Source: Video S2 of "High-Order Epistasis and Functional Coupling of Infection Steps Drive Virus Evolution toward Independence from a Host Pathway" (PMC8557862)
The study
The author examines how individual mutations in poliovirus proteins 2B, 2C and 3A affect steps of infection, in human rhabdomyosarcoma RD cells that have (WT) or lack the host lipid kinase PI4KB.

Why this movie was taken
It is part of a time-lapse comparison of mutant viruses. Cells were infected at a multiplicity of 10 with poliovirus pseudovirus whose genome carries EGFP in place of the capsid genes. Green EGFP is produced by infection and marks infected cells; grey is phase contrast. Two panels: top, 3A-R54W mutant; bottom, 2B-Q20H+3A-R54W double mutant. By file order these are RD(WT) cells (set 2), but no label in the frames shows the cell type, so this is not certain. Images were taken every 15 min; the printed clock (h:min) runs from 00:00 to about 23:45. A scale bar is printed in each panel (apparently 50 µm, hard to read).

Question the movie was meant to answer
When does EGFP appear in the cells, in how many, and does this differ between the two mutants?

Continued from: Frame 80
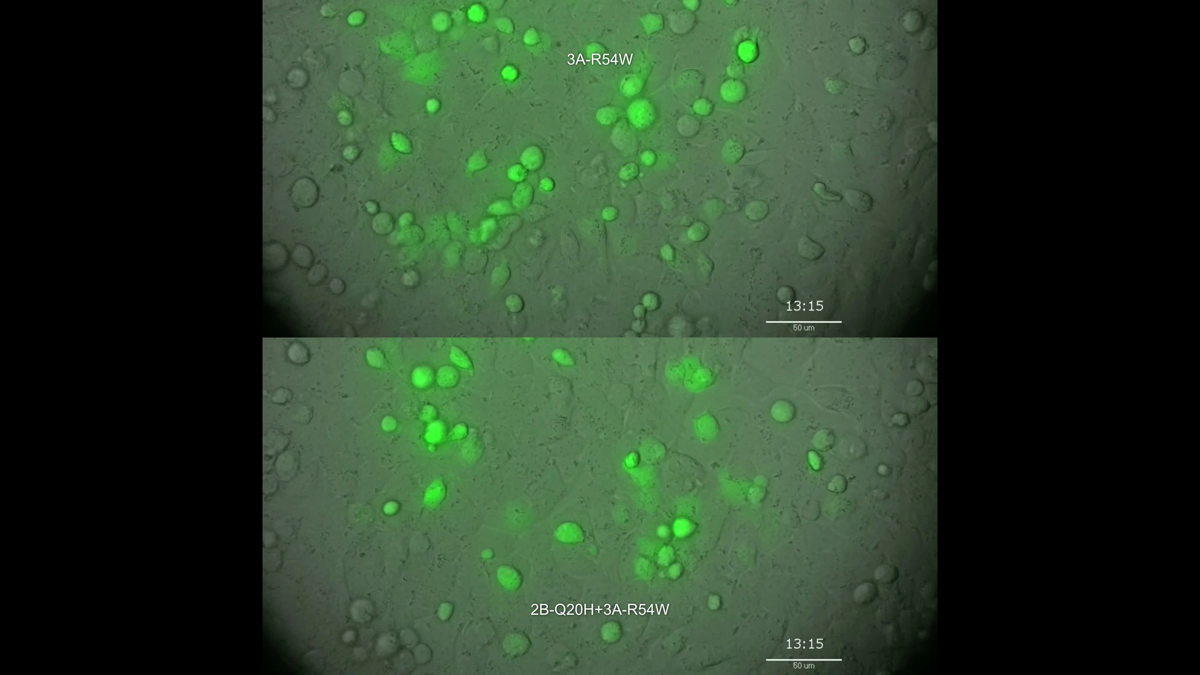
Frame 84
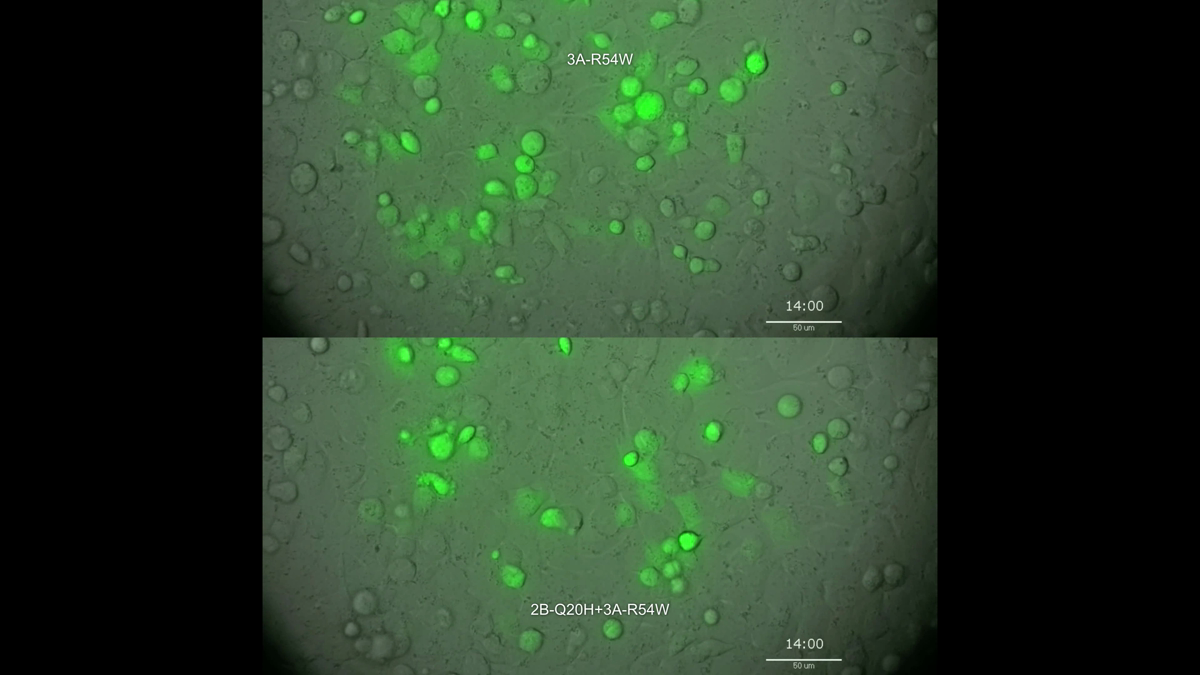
Infected cells are now mostly passing through late cytopathic stages, and I see no clear net recruitment: the totals stay near 40 EGFP-positive cells for 3A-R54W and in the mid-30s for the double mutant, so the fields still show no clear mutant difference.

In the double mutant, one bright oval cell grows ragged through 13:29 and 13:45 and is a crescent of EGFP-filled blebs by 14:00, so much of its reporter remains enclosed. A small sphere keeps its EGFP until 13:45 but is nearly colourless by 14:00, pointing to abrupt membrane failure. With 3A-R54W, a small bright sphere similarly gives way to a dimmer, ragged body in the last 15 minutes. Contraction, fragmentation and leakage are therefore probably separable steps.

Infection remains asynchronous, since several flat expressers in both panels are still spread. Another bright double-mutant sphere blurs by 13:29 and a compact bright cell occupies that area by 14:00; it may have lifted out of focus, so a lost signal is not always lysis.

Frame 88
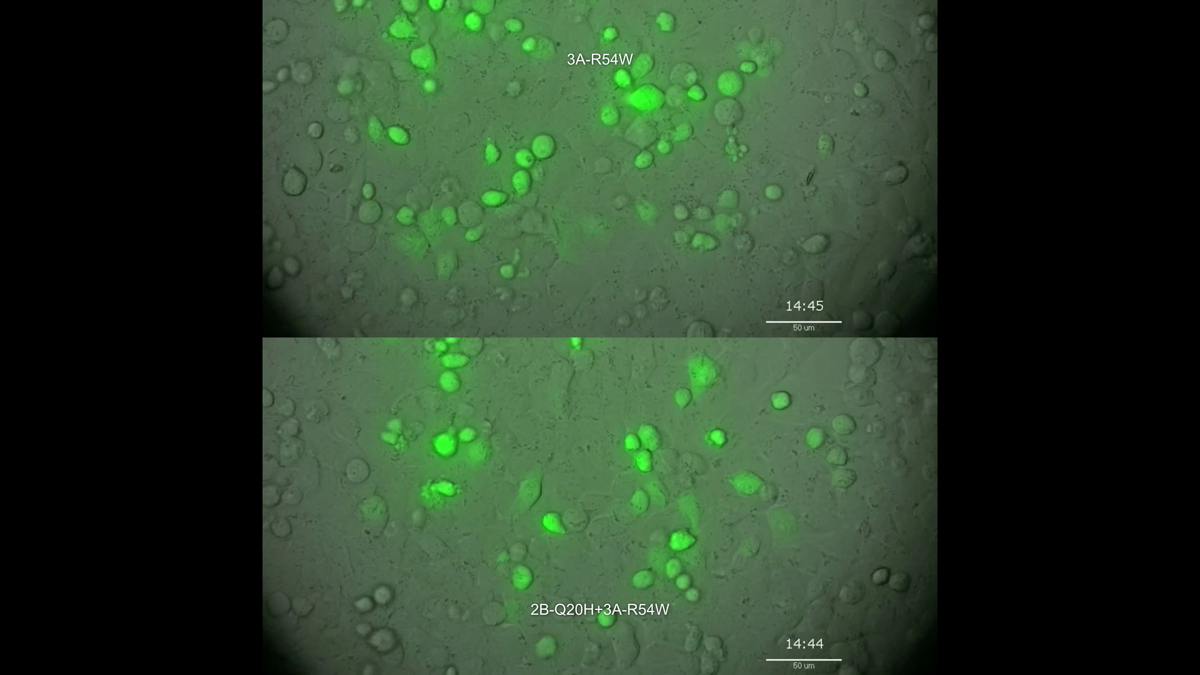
Cytopathic collapse continues in both mutants, and membrane failure removes EGFP signal about as fast as late expressers replace it. The counts stay near 40 for 3A-R54W and in the mid-30s for the double mutant, with no clear difference.

With 3A-R54W, one very bright sphere holds its reporter through 14:30, then gives way by 14:45 to a pale, ragged patch, probably from abrupt rupture. Elsewhere, the upper part of a bright pair is replaced by a dim body at 14:30 and a large, nearly EGFP-free sphere at 14:45. This supports the earlier idea of swelling with leakage, though displacement of a neighbour remains possible. An elongated expresser instead breaks into EGFP-containing blebs by 14:30, resembling apoptosis and showing that death takes more than one form.

In the double mutant, a flat cell contracts to a compact, brighter body by 14:44, and a large sphere shrinks and brightens after 14:30. Both gains could be concentration rather than new translation.

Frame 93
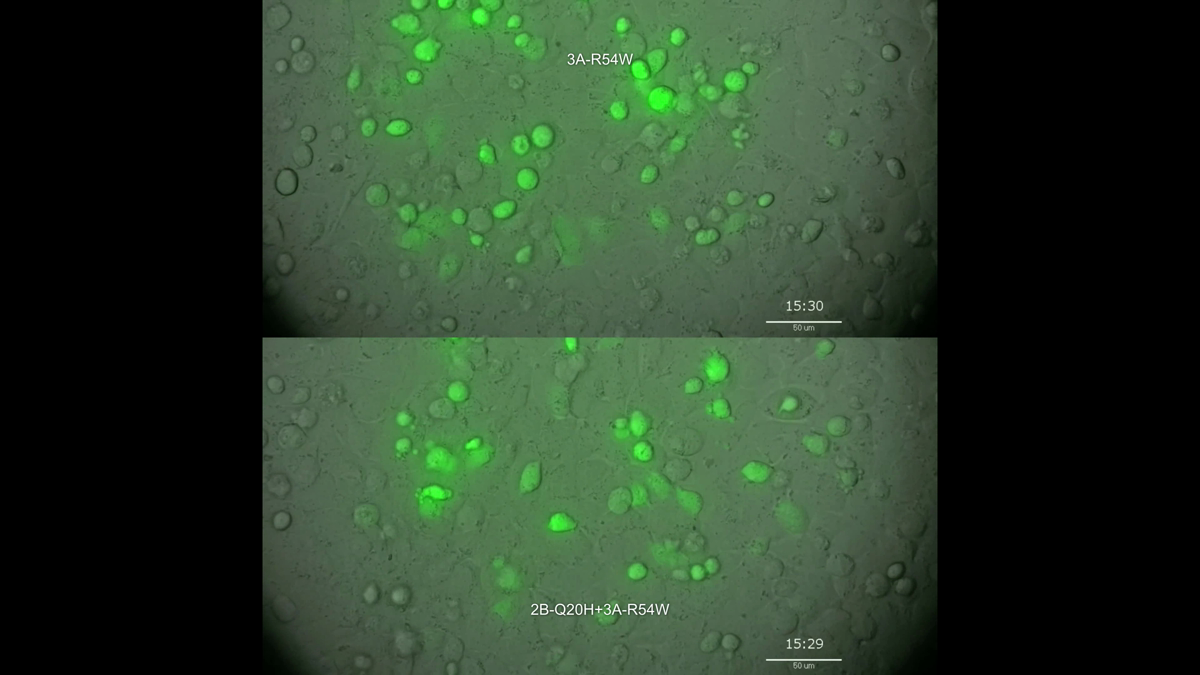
Membrane failure is now removing reporter from some of the strongest expressers, most visibly in the double mutant. One bright, compact double-mutant cell is a dim, ragged body by 14:59. The largest bright sphere there holds its EGFP through 15:14, then is a duller, granular mass at 15:29, as a smaller oval cell also pales. Each loss takes about 15 minutes or less after hours of retention, suggesting sudden permeabilisation rather than slow decay of EGFP.

Another double-mutant cell, compact until 15:14, shows a bright core inside a wide, pale envelope at 15:29. This is probably swelling or ballooning of the membrane, with EGFP retained around or in the nucleus.

Earlier stages persist beside these deaths: a spread double-mutant cell becomes a bright sphere, a spindle-shaped one shortens, and the brightest 3A-R54W cell rounds up by 15:15. Roughly 40 and low-to-mid 30s remain positive, so the extra losses in one field do not establish a mutant effect.

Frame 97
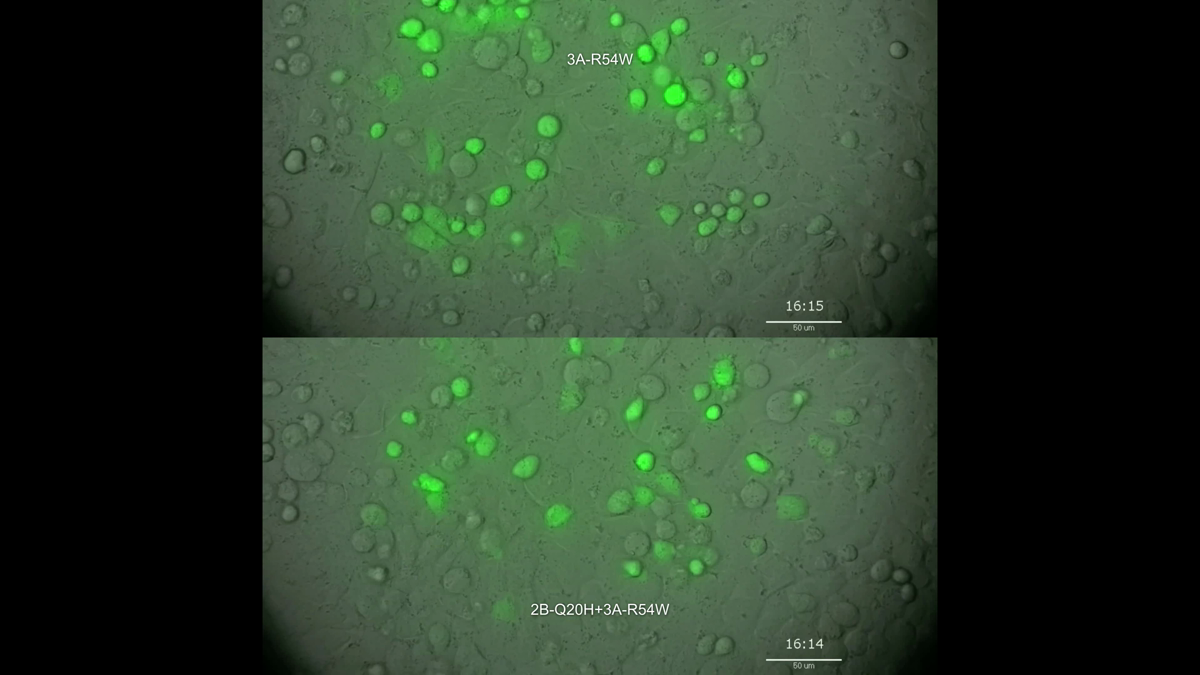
Swelling and membrane failure now spread through both cultures, and large, smooth, almost EGFP-free spheres become more numerous. Some probably leaked their reporter; others may have expressed little or be uninfected. The double-mutant cell with a bright core balloons into a wide, pale sphere with EGFP confined to a small body at its edge. Water entry through a failing membrane could explain this, but a nuclear location for that body is now less certain.

Loss can have a slow tail. The large double-mutant mass that dulled at 15:29 pales further through 15:59, so EGFP does not always escape within 15 minutes. Another bright cell becomes ragged at 15:59 and dimmer by 16:14.

Late contraction continues: a spread double-mutant expresser compacts by 15:59 and blebs by 16:14, and a flat, faint 3A-R54W cell becomes a sphere between 16:00 and 16:15. Roughly 40 3A-R54W and 30 double-mutant cells remain positive, still not clear evidence of a mutant effect.

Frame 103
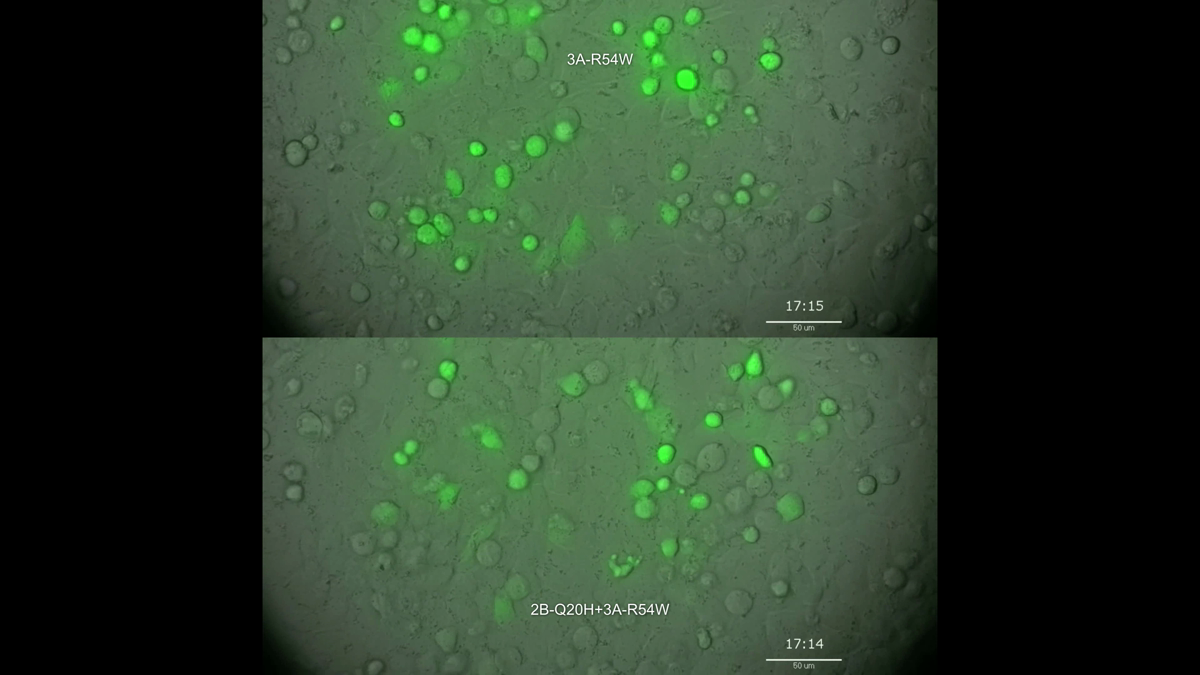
Contraction, fragmentation and ballooning continue side by side in both mutants. With 3A-R54W, a sphere that holds its EGFP evenly until about 17:00 is, by 17:15, a bright core off-centre in a wide, pale envelope. The same form appeared earlier in the double mutant, so it is not specific to one virus. Membrane swelling around a cell body that still retains reporter probably explains it.

Late 3A-R54W expressers are still detaching: a flat neighbouring pair compacts from about 16:45 into granular round cells by 17:15, and a faint spread cell becomes a brighter oval by 17:00. One polygonal cell stays spread while its signal sharpens.

In the double mutant, a compact expresser turns jagged by 16:44 and is a crescent of EGFP-filled fragments by 17:14, as in apoptosis. Another dims within 15 minutes, then fades further, while a ragged bright one smooths by 16:44. Roughly 40 and 30 cells remain positive, with no clear mutant difference.

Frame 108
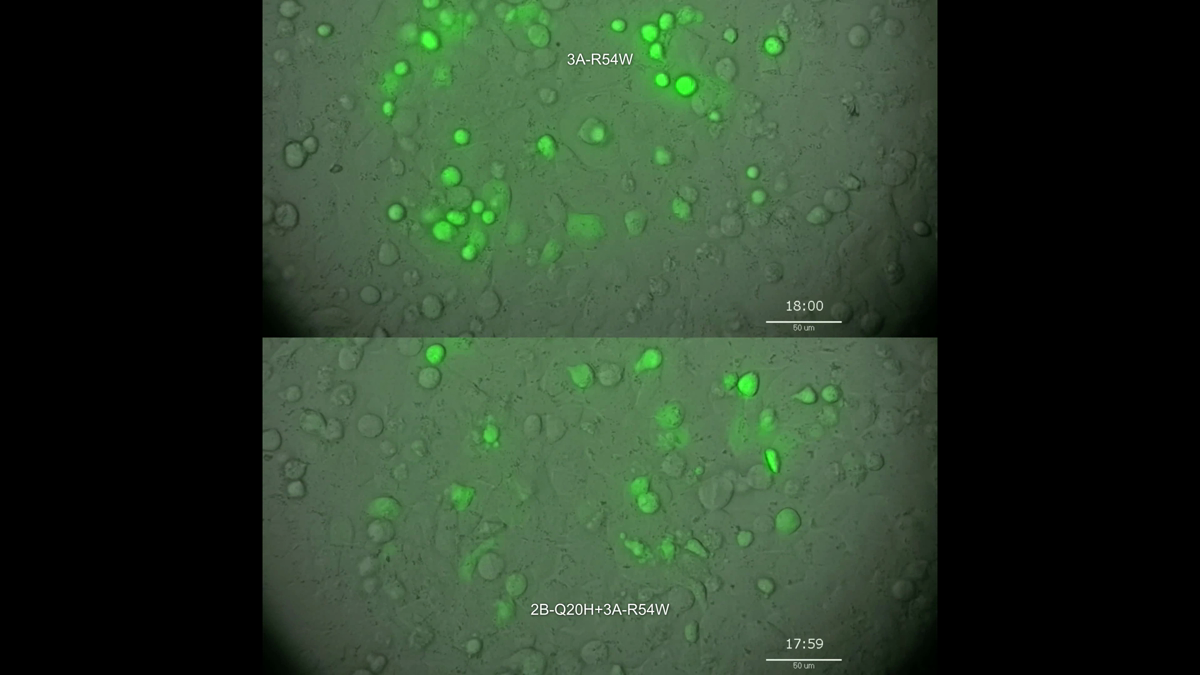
Reporter loss clearly outpaces new expression in the double mutant, whose EGFP-positive share of the field falls from about 27 to 19% in 45 minutes while 3A-R54W holds near 37-38%. Two small, touching double-mutant spheres, both bright at 17:14, collapse in turn: one is a pale, ragged body by 17:29, the other is dimmer then and a faint remnant by 17:44. A separate larger sphere is gone as a bright cell by 17:29, and a fourth turns ragged and dims by 17:44. The remnants left by the pair favour membrane failure over detachment; the larger one could have done either. I count mid-to-high 20s positive there against just under 40 with 3A-R54W, but this reflects loss of signal and does not show lower cumulative infection. The crescent of EGFP-filled fragments persists to 17:59 as a ragged row, so some reporter stays enclosed.

With 3A-R54W, the ballooned cell does not burst. Its pale envelope becomes less round by 17:45 while a compact core keeps its EGFP, so swelling need not quickly end in rupture. A bright oval expresser dims into a broad body by 17:30, probably through leakage, while an elongated neighbour rounds up. A large, flat expresser draws in its pointed end but remains spread, showing that infection is still asynchronous.

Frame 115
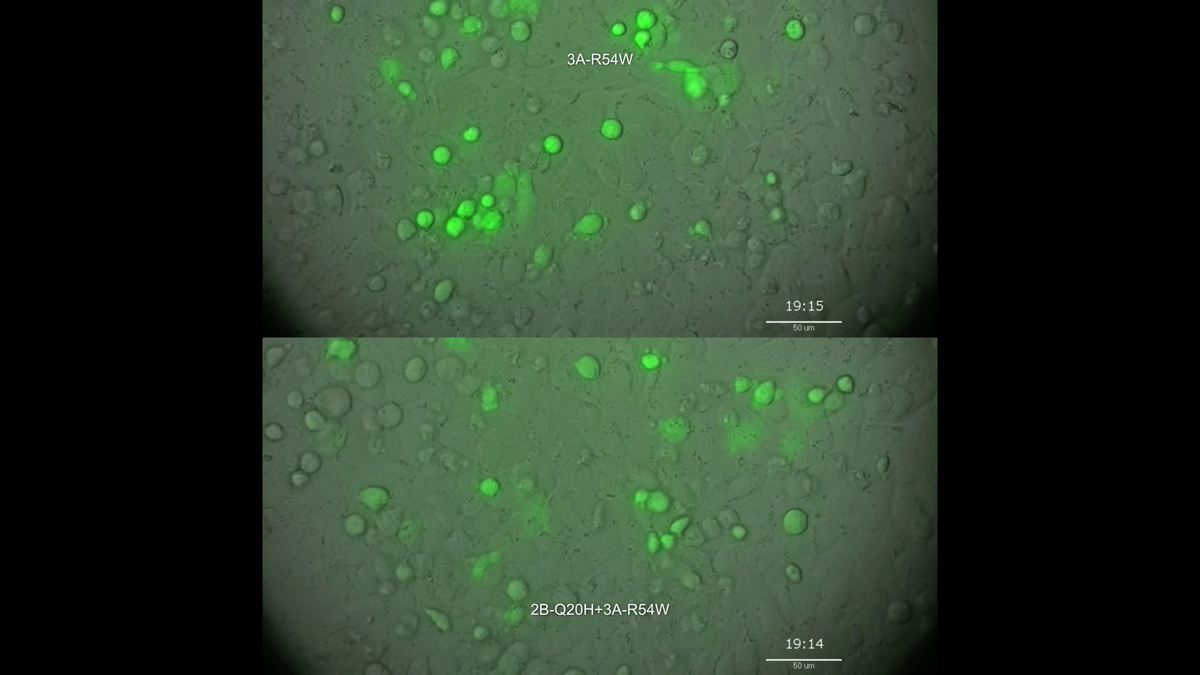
Infected cells are still contracting and dying, but one swollen 3A-R54W cell looks compact again. At 18:30 its pale envelope lies beside the bright body, and by 18:45 a compact sphere with even EGFP stands alone. Its summed signal, about 40% lower while ballooned, is back at its starting level by 19:15, so the reporter probably never leaked; dilution or defocus in the swollen form could explain the dip. The cell may have retracted or shed a large bleb, although an EGFP-poor neighbour lying over it would look similar.

The large, flat 3A-R54W expresser becomes a smaller, brighter oval over about an hour, so contraction is not always abrupt. Nearby, the brightest sphere holds until 19:00, then is irregular and blurred at 19:15, probably collapsing but still rich in EGFP.

In the double mutant, the EGFP-positive share of the field bottoms out near 16%, from about 37% at 15:00. A bright spindle-shaped cell rounds by 18:14, and only diffuse, weak signal remains there at 18:29, consistent with rupture or detachment. The row of EGFP-filled fragments condenses into a few bright lobes by 18:59, so they still retain reporter, while a few flat cells begin to gain signal. Roughly 35 and high-20s cells remain positive, with no clear mutant effect.

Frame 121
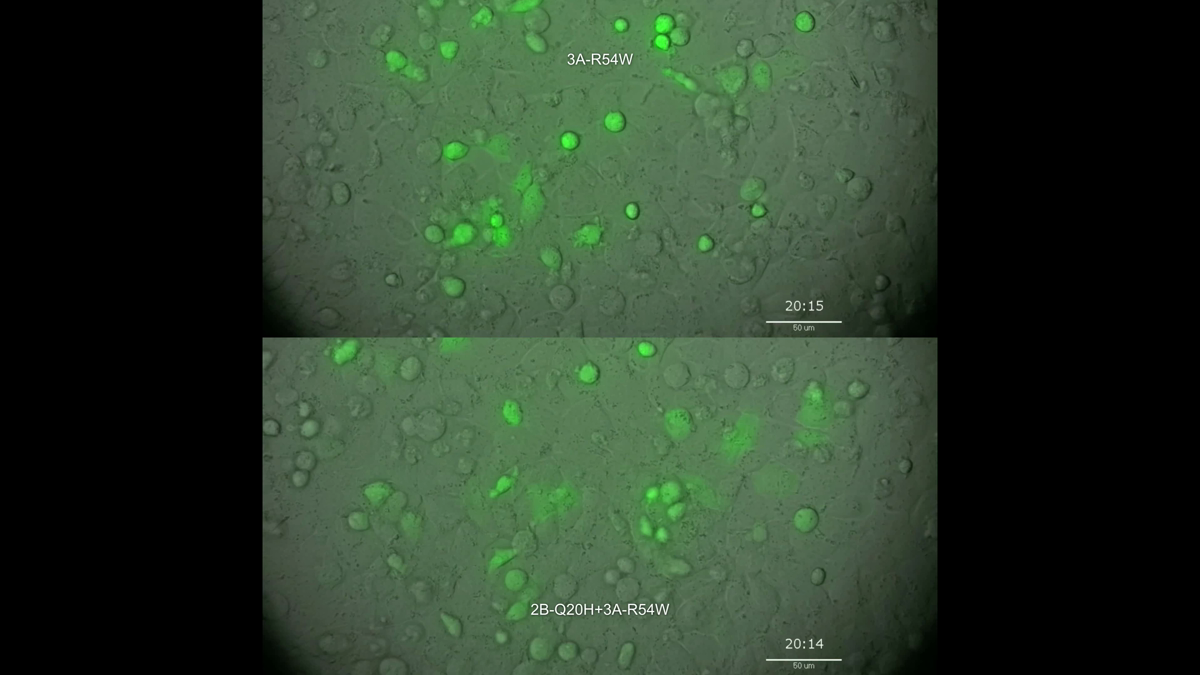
The two fields now move in opposite directions. With 3A-R54W, reporter loss outruns new expression and the EGFP-positive share of the field falls from about 34 to 28% in an hour. In the double mutant it rises from about 17 to 20%, because several flat cells brighten slowly without rounding while older ones fail, probably genomes that reached productive copying very late. Infection by new particles is not expected without capsid genes.

With 3A-R54W, the blurred, brightest sphere at 19:15 is gone by 19:30, leaving pale bodies, so collapse ended in rupture or detachment. In a tight group of spheres away from the early cluster, some dim or disappear by 19:45, though others keep their EGFP. The oval 3A-R54W expresser becomes ringed by blebs by 19:30 and remains blebbed and EGFP-positive at 20:15, its membrane probably still largely sealed. Two small, dim cells contract into brighter bodies, probably by concentrating their reporter.

In the double mutant, two bright neighbours fade between 19:29 and 19:44, and a third turns ragged before leaving only diffuse signal by 20:14. A sphere shrinks into an irregular fragment that stays bright, while a blebbed cell ends as a smooth oval. Roughly 30 and mid-20s clearly bright cells remain, plus fainter ones, still without a clear mutant effect.

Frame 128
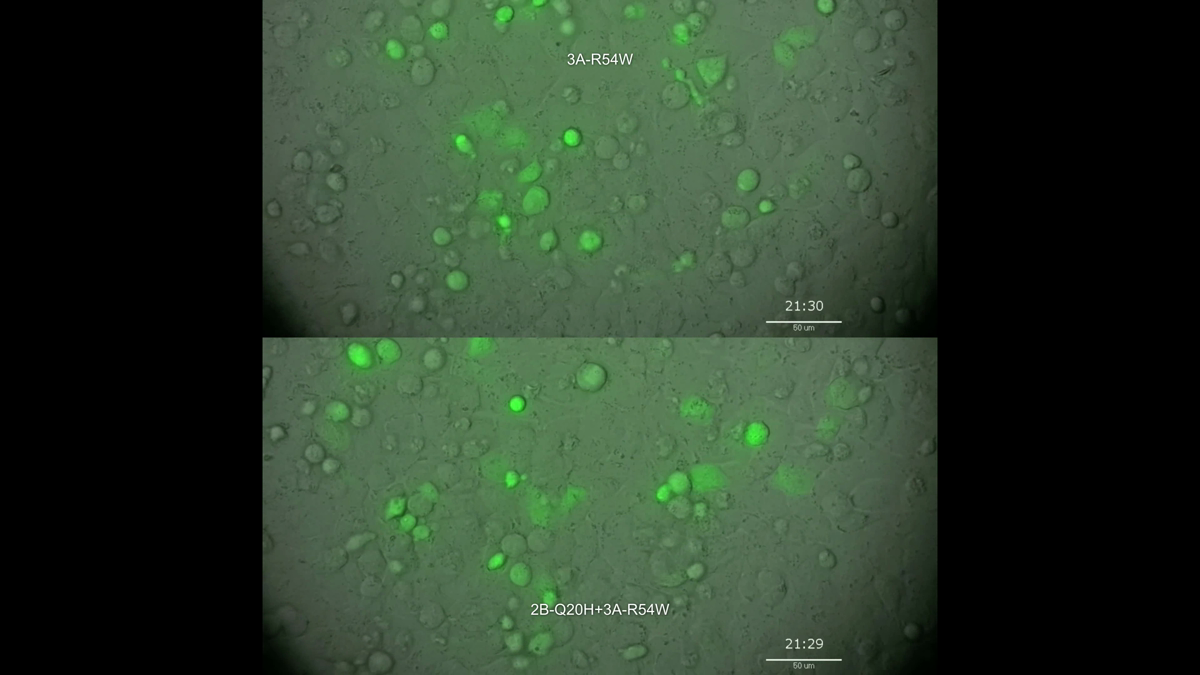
Membrane failure is still stripping reporter from long-lived bright cells, while late expressers contract behind them. The 3A-R54W sphere that had ballooned and become compact again stays bright until 21:00, then loses nearly half its signal by 21:15 and most of it by 21:30. Its recovery therefore lasted only about two hours, ending in rapid loss, probably sudden permeabilisation.

Blebbing again proves reversible for a time: the heavily blebbed 3A-R54W cell smooths from 20:30 into a bright sphere by 21:00, with its EGFP undiminished.

The double mutant shows swelling as a sequence. A bright sphere shrinks by 20:59, has EGFP confined to one side of a wide pale envelope at 21:14, and is a large sphere with diffuse signal at 21:29. Its summed EGFP has roughly halved; leakage, dilution and defocus cannot be told apart at this point. Elsewhere in that panel a flat expresser contracts into a bright sphere between about 20:45 and 21:15, while two flat, faint cells gain signal without rounding, probably from continuing late translation. The brighter cells now number roughly 30 with 3A-R54W and mid-20s with the double mutant; the earlier gap has closed mainly through loss with 3A-R54W, helped by late gain in the double mutant.

